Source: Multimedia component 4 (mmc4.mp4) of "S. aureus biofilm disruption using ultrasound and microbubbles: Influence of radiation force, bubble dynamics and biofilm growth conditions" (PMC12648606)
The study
The authors grow S. aureus biofilms in microfluidic channels, add lipid-shelled, perfluorobutane-filled microbubbles (mean about 1 µm, with a few above 10 µm), apply 1.1 MHz focused ultrasound at a peak negative pressure of 360 or 2500 kPa, and measure biofilm removal.

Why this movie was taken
To watch microbubbles on the chip during ultrasound. Single-panel, transmitted-light brightfield high-speed recording, no fluorescent label, inside the ultrasound focal region. Ultrasound comes from above, in pulses at 1 kHz with 1 % duty cycle; single oscillations are too fast to see. Large microbubbles are dark discs with bright centres; small ones are the fine background speckle. The field is about 541 × 318 µm, scale bar 100 µm. The red clock runs from -8.40 to 191.20 ms, about 0.4 ms per distinct frame; zero is presumably ultrasound onset.

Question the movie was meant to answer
How, if at all, do microbubbles of different sizes respond to ultrasound at this pressure, and on what timescale?

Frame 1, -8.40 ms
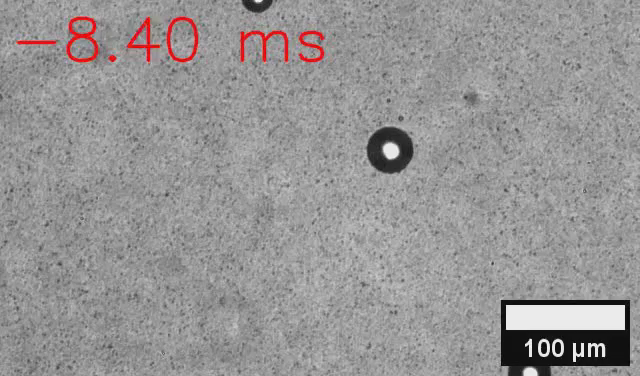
The system is a suspension of lipid-shelled perfluorobutane microbubbles, meant to turn ultrasound into mechanical force on *S. aureus* biofilm. The lipid lowers surface tension and slows gas loss, while the compressible core shrinks and swells with each pressure cycle. From other work, oscillating bubbles shear nearby material by microstreaming, attract or repel one another through secondary radiation (Bjerknes) forces, are pushed along the beam, and at higher pressures may collapse or fragment.

Size should matter: an uncoated bubble resonates at 1.1 MHz when roughly 6 µm across, and a shell shifts that somewhat. The micron-sized majority therefore lies below resonance and the largest bubbles far above it. Each pulse lasts about 10 µs, roughly 11 cycles, followed by about 990 µs of rest, so this recording can reveal only the accumulated outcome: displacement, clustering, growth or loss.

At -8.40 ms the bubbles are presumably still undriven. One intact bubble about 39 µm wide sits among small ones dispersed singly with no obvious clusters, and two other large bubbles are cut off by the field edges. The large bubbles' round outlines fit surface tension holding them at rest. No biofilm can be identified; some specks could be 1 µm cocci, which this unlabelled contrast cannot separate from small bubbles.

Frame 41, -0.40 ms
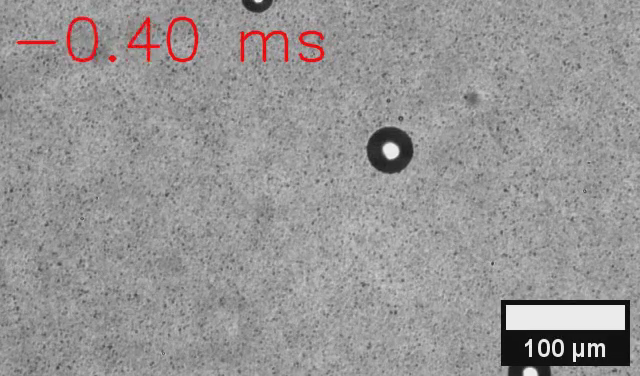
The suspension is still undriven, and nothing in it visibly responds over these 8 ms. The 39 µm bubble keeps its width, round outline and position, the bubbles cut off by the edges are also unchanged, and the small ones stay dispersed, moving no more than about 2 µm.

That stillness fits the physics: thermal motion should carry a 1 µm bubble only about 0.1 µm in this time, and its buoyant rise is negligible. A free 39 µm gas bubble would rise at nearly 1 mm/s, or 6–7 µm over this interval. Its steady appearance therefore suggests it is already resting against the channel's upper wall, though motion along the viewing axis is hard to judge.

Gas loss and background flow are thus too slow to matter on this timescale. Abrupt clustering, displacement or size change after zero could reasonably be attributed to ultrasound.

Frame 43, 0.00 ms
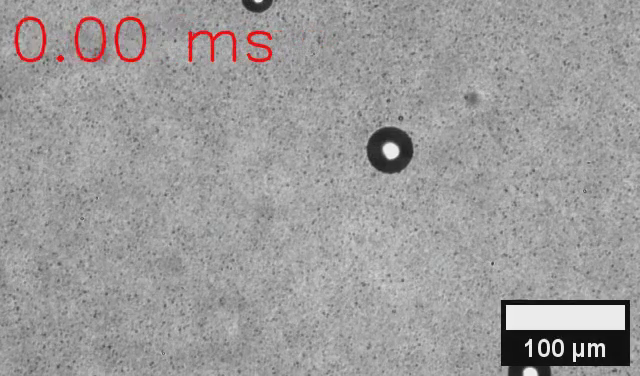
The smallest bubbles respond first: within one 0.4 ms step many lose contrast or disappear, while the large bubbles do not visibly change. On the side away from the 39 µm bubble, roughly a fifth of the distinct dark specks are lost, and the suspension passes about 4 % more light, after 8 ms in which both held steady. The two bodies beside the 39 µm bubble, roughly 3 and 4 µm wide, are still there and still dark. The survivors stay in place, with no clustering or streaming yet.

This abrupt change suggests that the first roughly 10 µs pulse has already acted by this frame. Shell rupture and fragmentation into submicron remnants, which would dissolve quickly, probably explain the loss. Displacement out of focus or merging are alternatives, though bubbles pushed out of focus should still scatter light, so the clearer suspension favours real loss. The 39 µm bubble keeps its width and outline, consistent with a size far above resonance and a large gas reserve. Small-bubble response can therefore begin within a single pulse cycle.

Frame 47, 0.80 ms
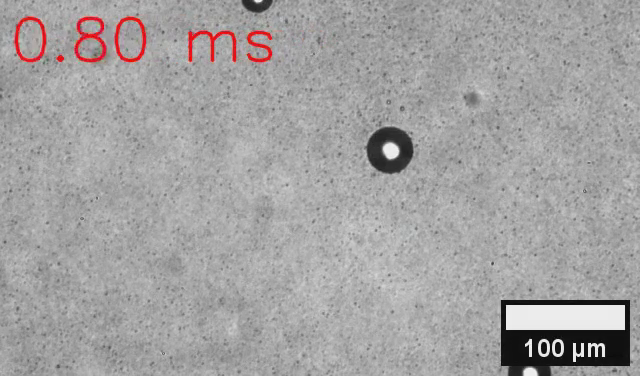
The small-bubble population is now clearly thinning, while the bubbles tens of microns wide keep their size and position. Since 0.00 ms the emptier side has lost about 40 % of its remaining dark specks, the other side about a quarter, and the suspension passes still more light. The specks have shifted by only about 0.2 µm, so bulk flow did not sweep them away. Rupture followed by dissolution of the fragments probably explains this loss, because shrinkage can continue between pulses. Axial displacement out of focus could contribute, but bubbles moved out of focus would still scatter light.

The two small bodies beside the 39 µm bubble respond differently. The roughly 3 µm one turns pale and ring-like by 0.40 ms and shifts about 1 µm toward it. The roughly 4 µm one moves about 8 µm away from it, nearly all after 0.40 ms. A bubble this small stops within microseconds of losing its drive, so a pulse probably fell in that step. Secondary Bjerknes repulsion is plausible for the larger neighbour, since bubbles below and above resonance oscillate out of phase. The change to a ring could be defocus or a change of size.

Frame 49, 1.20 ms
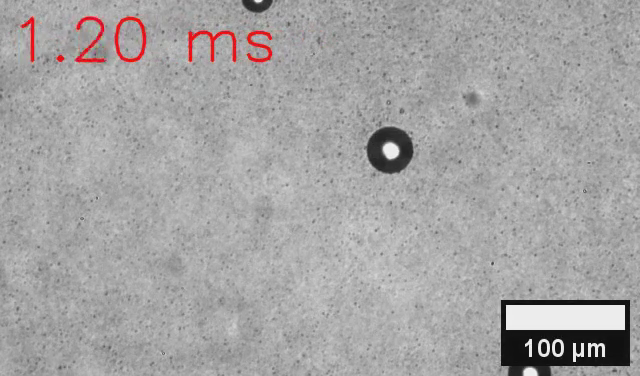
The small bubbles keep disappearing: on the emptier side about another eighth of the distinct dark specks is lost in this single 0.4 ms step, against about one in twenty on the other side. The large bubbles keep their size and outline, and the surviving small ones stay where they were. If the previous displacement marked a pulse shortly before 0.80 ms, the next one at 1 kHz would come after 1.40 ms, so some of this loss probably happens at rest. That fits other work, in which lipid is shed during microsecond pulses and gas diffuses out between them (PMC7250395).

The roughly 4 µm body beside the 39 µm bubble starts back, moving about 2 µm toward it, which is far above its jitter before zero. Viscous drag stops micron-sized bubbles almost at once, so it cannot be coasting. Either a pulse did act here, or the fluid around it is moving; neither can be decided from one step.

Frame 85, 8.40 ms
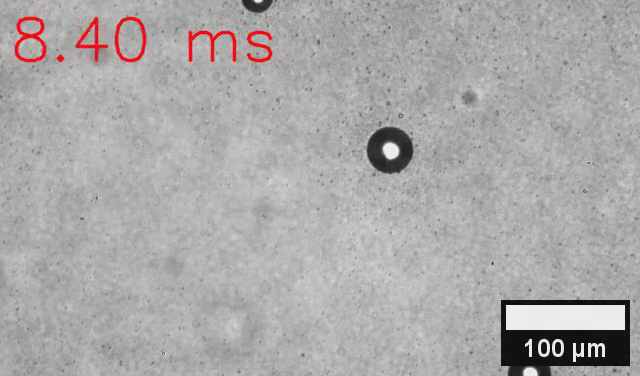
The small-bubble population keeps dying away across several pulses, and the suspension now begins to flow, while the bubbles tens of microns wide keep their size and place. Loss is fastest until about 4.8 ms and slower afterwards. About seven pulses fall in this interval, so damage probably accumulates: each pulse ruptures the weakest shells or strips lipid and lets gas dissolve, leaving sturdier survivors.

Faint speckle drifts past the 39 µm bubble toward the emptied side at about 0.2–0.7 mm/s. Nothing moved before zero, so the ultrasound probably drives this flow, through acoustic streaming or radiation force on bubbles that drag fluid along. A drift of a few microns cannot empty a field hundreds of microns wide, so it does not explain the loss. Many dark specks stay still while they fade, perhaps because they touch a wall.

Clearing is uneven: the side away from the 39 µm bubble empties most, while more speckle persists above and around it. Local pressure differences or different depths might explain this; shielding by the large bubble is only a guess. The roughly 4 µm neighbour finishes its return by about 2.8 ms, some 2 µm farther out than it began, and turns ring-like. This reversal speaks against simple, lasting Bjerknes repulsion.

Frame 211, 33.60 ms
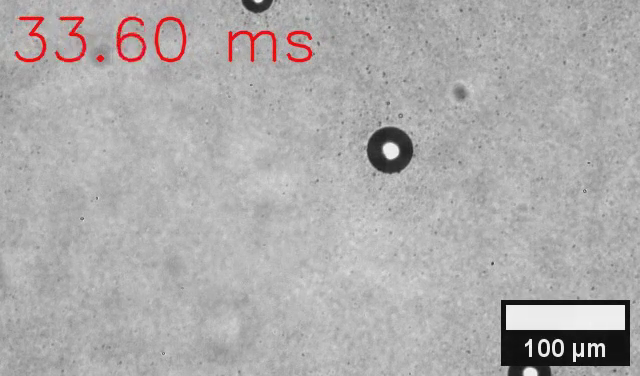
The small-bubble population keeps shrinking, but much more slowly than during the first five or so pulses, and a steady flow now carries faint speckle across the field. This long tail of loss fits unequal susceptibility: the weakest bubbles went first, and survivors probably lose gas or lipid a little per pulse. The flow runs at roughly 0.2–0.7 mm/s toward the emptied side, fanning out as it goes, and about 25 pulses sustain it.

Persistent specks and 2–4 µm rings, including two beside the 39 µm bubble, hold their position against this flow, so they are probably attached to a wall; some could be cocci or debris that contain no gas. The 39 µm bubble is unchanged, so accumulated pulses neither grow nor dissolve it visibly, and it too resists being carried off.

The out-of-focus object drifts about 8 µm at 0.3 mm/s and darkens slightly. A second, fainter body on the speckled side moves about 16 µm, at roughly 0.6–0.7 mm/s. Both travel broadly the same way as the speckle around them, so streaming at their own depths explains them better than attraction to the 39 µm bubble.

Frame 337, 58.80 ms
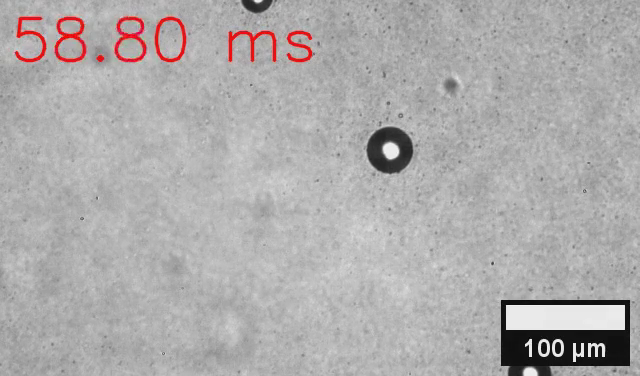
The suspension is now close to a plateau in number, but not in motion: about 25 more pulses cost it only a modest number of small bubbles, while streaming continues across the field at roughly 0.3–0.7 mm/s. The susceptible bubbles are probably mostly spent, and what remains is sturdier, weakly driven, or not gas at all. The isolated rings and dark specks on the emptied side hold their size and place while faint speckle passes them. The 39 µm bubble is again unchanged, so repeated pulses do not visibly pump gas into or out of it.

The out-of-focus object drifts about 11 µm at roughly 0.4 mm/s, or 0.4 µm per pulse, and gains a bright flank that hints at a slow change of depth. Its distance from the 39 µm bubble shrinks by only about 2 µm, so it passes sideways. The speckle on either side of it moves the same general way at 0.4–0.7 mm/s, so it is probably carried. The fainter body on the speckled side covers about 18 µm at 0.7 mm/s. It comes about 13 µm nearer the 39 µm bubble, but the local flow also runs that way.

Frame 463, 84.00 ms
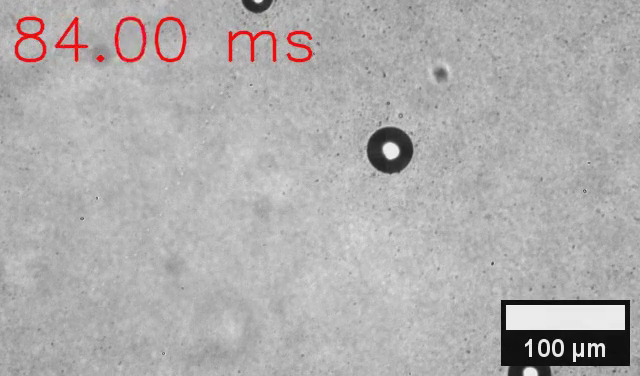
The small-bubble population has essentially reached its plateau: about 25 more pulses bring little further loss beyond frame-to-frame flicker. The isolated ring and dark speck on the emptied side, the 39 µm bubble and the two small bodies beside it all keep their contrast and place, with no visible growth, dissolution or attraction. What remains is therefore probably pulse-tolerant, wall-attached or not gas at all.

The streaming changes its shape. It strengthens slightly on the emptied side, to about 0.7 mm/s, and weakens on the speckled side, to about 0.2–0.4 mm/s, so the flow is not uniform. Redistribution of the bubbles that drive it is a possible reason, but a guess. Blurred patches on the emptied side stay still while speckle passes them, so they are probably dirt or lie outside the fluid.

The out-of-focus object travels about 13 µm at roughly 0.5 mm/s, faster than before, and its core looks more compact. It is now about 2 µm farther from the 39 µm bubble, having passed its closest approach, so attraction toward that bubble cannot explain its path. The fainter body slows to about 0.5 mm/s, as the speckle around it does.

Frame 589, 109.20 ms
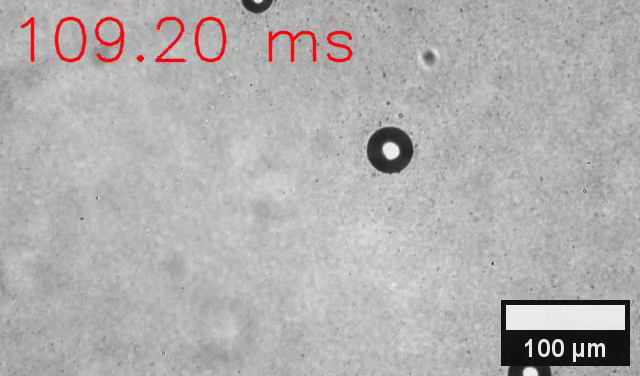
The small-bubble population stays at its plateau: about 25 more pulses cause no loss that stands out from frame-to-frame flicker. The isolated ring and dark speck on the emptied side, and the two small bodies beside the 39 µm bubble, hold their contrast and place. The 39 µm bubble is unchanged too.

The fluid, by contrast, keeps moving. Faint speckle streams at about 0.5–0.75 mm/s on the emptied side but slows to 0.1–0.3 mm/s on the speckled side, so the flow is spreading out from somewhere near there.

The out-of-focus object travels about 17 µm at roughly 0.7 mm/s, moving about 8 µm farther from the 39 µm bubble. Across the last four intervals its speed has doubled from about 0.3 mm/s. The speckle on either side of it now moves the same way at 0.5–0.8 mm/s, so the object is probably carried from slower into faster fluid, or to a faster depth, rather than pulled by a bubble. The fainter body slows to about 0.4 mm/s in the slackening flow on the speckled side, which fits the same reading.

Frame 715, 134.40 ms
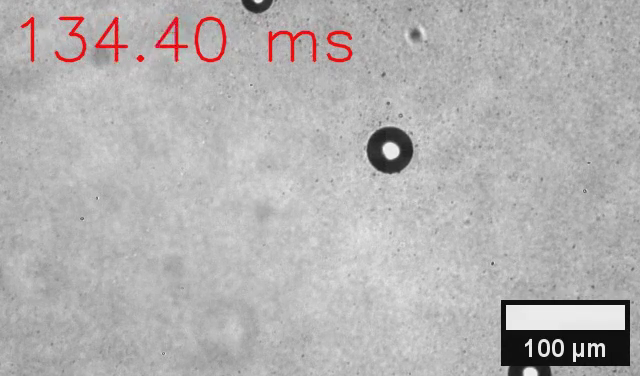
The surviving population stays at its plateau through about 25 more pulses: the two isolated specks on the emptied side and the two small bodies beside the 39 µm bubble keep their contrast and place, and the 39 µm bubble itself is unchanged.

The flow now comes almost to a standstill on the speckled side, where faint speckle moves at about 0.1 mm/s, while it still streams at 0.6–0.75 mm/s on the emptied side. Fluid leaving a nearly still region along the imaged plane has to be replaced, so it probably arrives there from another depth, as in a streaming cell. The drive behind it cannot be identified from the image.

The out-of-focus object speeds up again, covering about 22 µm at roughly 0.9 mm/s, or 0.9 µm per pulse, and ends about 15 µm farther from the 39 µm bubble. The speckle beside it moves the same way at 0.5–0.8 mm/s, so it probably rides a faster layer of the same flow; attraction to an unseen bubble is not needed. Attached specks nearby stay put, which shows their hold on the wall, not still fluid. The fainter body has slowed to about 0.3 mm/s with the fluid around it.

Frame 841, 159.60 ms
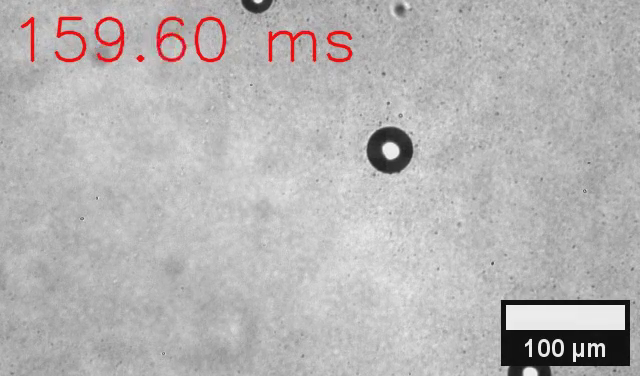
The surviving bubbles hold their plateau through about 25 more pulses. The two specks on the emptied side, the two small bodies beside the 39 µm bubble and that bubble itself stay in place without evident growth, loss or clustering.

The flow has reversed on the speckled side: faint speckle there now drifts away from the 39 µm bubble at about 0.1–0.2 mm/s, while on the emptied side it still streams the other way at roughly 0.6–0.8 mm/s. The fluid thus diverges from a nearly still region beside the 39 µm bubble, on its speckled side. Such divergence fits fluid arriving from another depth and spreading along a wall, which is probable but not seen directly.

The out-of-focus object keeps going, about 25 µm at a near-constant 1.0 mm/s, or 1 µm per pulse, and ends some 19 µm farther from the 39 µm bubble. Its acceleration is easing, which fits carriage by a steady flow better than attraction to a bubble ahead. The fainter ring-like body drifts about 7 µm at 0.3 mm/s, mostly sideways to the 39 µm bubble. It lies near the still region, so its lower speed and different heading follow from its place in the flow.

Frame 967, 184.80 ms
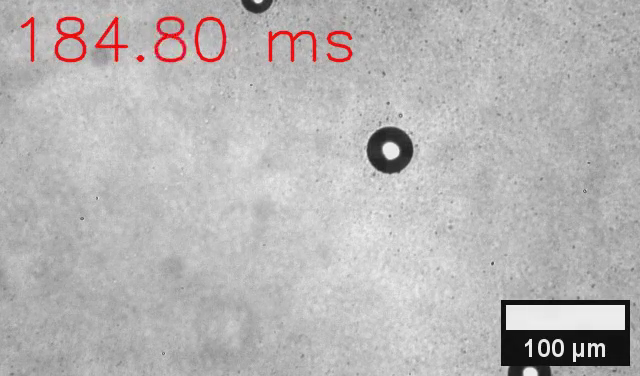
The surviving suspension stays at its plateau for about 25 more pulses. The two specks on the emptied side, the two small bodies beside the 39 µm bubble and that bubble itself hold their size and place, with no loss or clustering beyond flicker. Small-bubble loss was thus concentrated in the first few milliseconds, and continued driving at this pressure mostly moves the visible remainder rather than destroying it.

The diverging flow persists: faint speckle streams at about 0.5–0.75 mm/s over the emptied side and drifts the opposite way, at up to 0.3 mm/s, on the speckled side. The fluid around the 39 µm bubble has also grown steadily clearer to light, while the distant corner of the emptied side has not, so a simple lamp change is unlikely. Fluid poorer in bubbles arriving from another depth is a possible reason.

The out-of-focus object keeps its heading and leaves the field by about 170 ms, still at roughly 1 mm/s and with no final surge toward an unseen bubble. The faint ring-like body drifts on at about 0.3 mm/s, another 7 µm or so, ending only about 3 µm nearer the 39 µm bubble, as the flow around it would carry it.

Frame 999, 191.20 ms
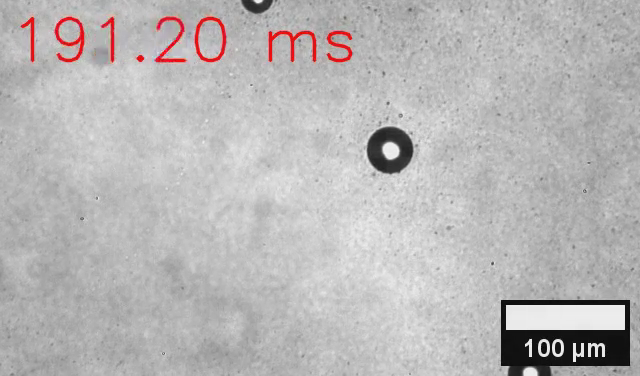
The suspension ends on its plateau: the surviving small bubbles, the two specks on the emptied side and the 39 µm bubble with its two small neighbours keep their size and place. If pulsing continues, about six more pulses pass here without clear loss, whereas a similar number at the start removed much of the speckle. The population has therefore changed, with the susceptible bubbles probably spent. The fluid still streams at about 0.3–0.6 mm/s over the emptied side and the opposite way, at up to 0.3 mm/s, on the speckled side, which suggests that the drive is still on.

A few faint bright specks on the emptied side flicker in and out. They may be small bubbles or debris shifting in depth, since defocus can invert contrast, and they do not establish new bubbles.

Overall, this movie shows small bubbles disappearing from view within milliseconds and the fluid starting to stream, while the largest bubble shows no lasting change over roughly 190 pulses. Rupture with gas dissolution remains the likeliest cause of the loss. Oscillation itself is unresolved, so the 39 µm bubble may still pulsate, and no biofilm effect can be judged here.

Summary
Lipid-shelled perfluorobutane microbubbles turn pressure cycles into oscillation, force and flow; the shell slows gas loss until it fails. Before zero (-8.40 to -0.40 ms) the suspension is stable and still, with one 39 µm bubble among dispersed small ones. Small bubbles begin disappearing at 0.00 ms, when about a fifth of the distinct dark specks on the side that empties most are lost, and about half are gone there by 0.80 ms. Loss is fastest until about 4.8 ms, slows through 33.60 ms and nears a plateau by 58.80–84 ms. Many fade in place, without clustering, and the suspension becomes clearer to light, so shell rupture and gas dissolution are the likeliest cause, though displacement out of focus may contribute. Within the first few milliseconds the fluid also starts to stream, at about 0.2–0.7 mm/s toward the emptied side. By about 135–160 ms the flow has reversed on the speckled side, so it diverges from a nearly still region beside the 39 µm bubble. That bubble keeps its size and place to 191.20 ms. A roughly 4 µm neighbour jumps about 8 µm away by 0.80 ms and returns most of the way by about 2.8 ms. An out-of-focus object, probably carried by the flow, speeds up from about 0.3 to 1.0 mm/s and leaves the field by about 170 ms.

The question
The movie answers partly. Response depends on size: many small bubbles vanish from view within one to five pulses, and further loss takes tens of milliseconds, as -0.40, 0.00, 0.80, 8.40 and 58.80 ms show. The remaining mobile bodies stream for as long as the recording lasts. The 39 µm bubble shows no lasting change over about 190 pulses, if pulsing continues (compare -8.40 with 191.20 ms). Some bodies of a few microns persist, so size alone may not decide survival. Timing is clear to about 0.4 ms, but oscillation is unresolved, so an apparently unresponsive bubble may still pulsate. Rupture is inferred. Only one whole large bubble is seen, the pressure is not printed, and no biofilm effect can be judged.

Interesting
1. Clearing is uneven: speckle persists above and around the 39 µm bubble while the opposite side empties. This could mean uneven pressure, different depths or shielding by the large bubble; drift of a few microns in the first 8 ms is too small to explain it. The pattern is fairly certain, its cause is not. Map the field with a hydrophone and repeat with large bubbles elsewhere or removed.

2. The fluid is still before zero, then streams across the whole field and slowly changes shape, ending as a flow that diverges from beside the 39 µm bubble. Two out-of-focus bodies, one speeding up and one slowing down, broadly follow it. The flow is well supported; whether acoustic streaming, radiation force on bubbles or microstreaming drives it is open. Tracer beads with and without bubbles, depth-resolved imaging and switching ultrasound off mid-recording would separate these.

3. Isolated rings and dark specks on the emptied side survive throughout and hold still while speckle streams past. They are probably attached to a wall, and could be sturdier bubbles, debris or cocci. Persistence is clear, identity is not. Label the lipid and stain the bacteria, then apply static overpressure, which should shrink only gas-filled bodies.

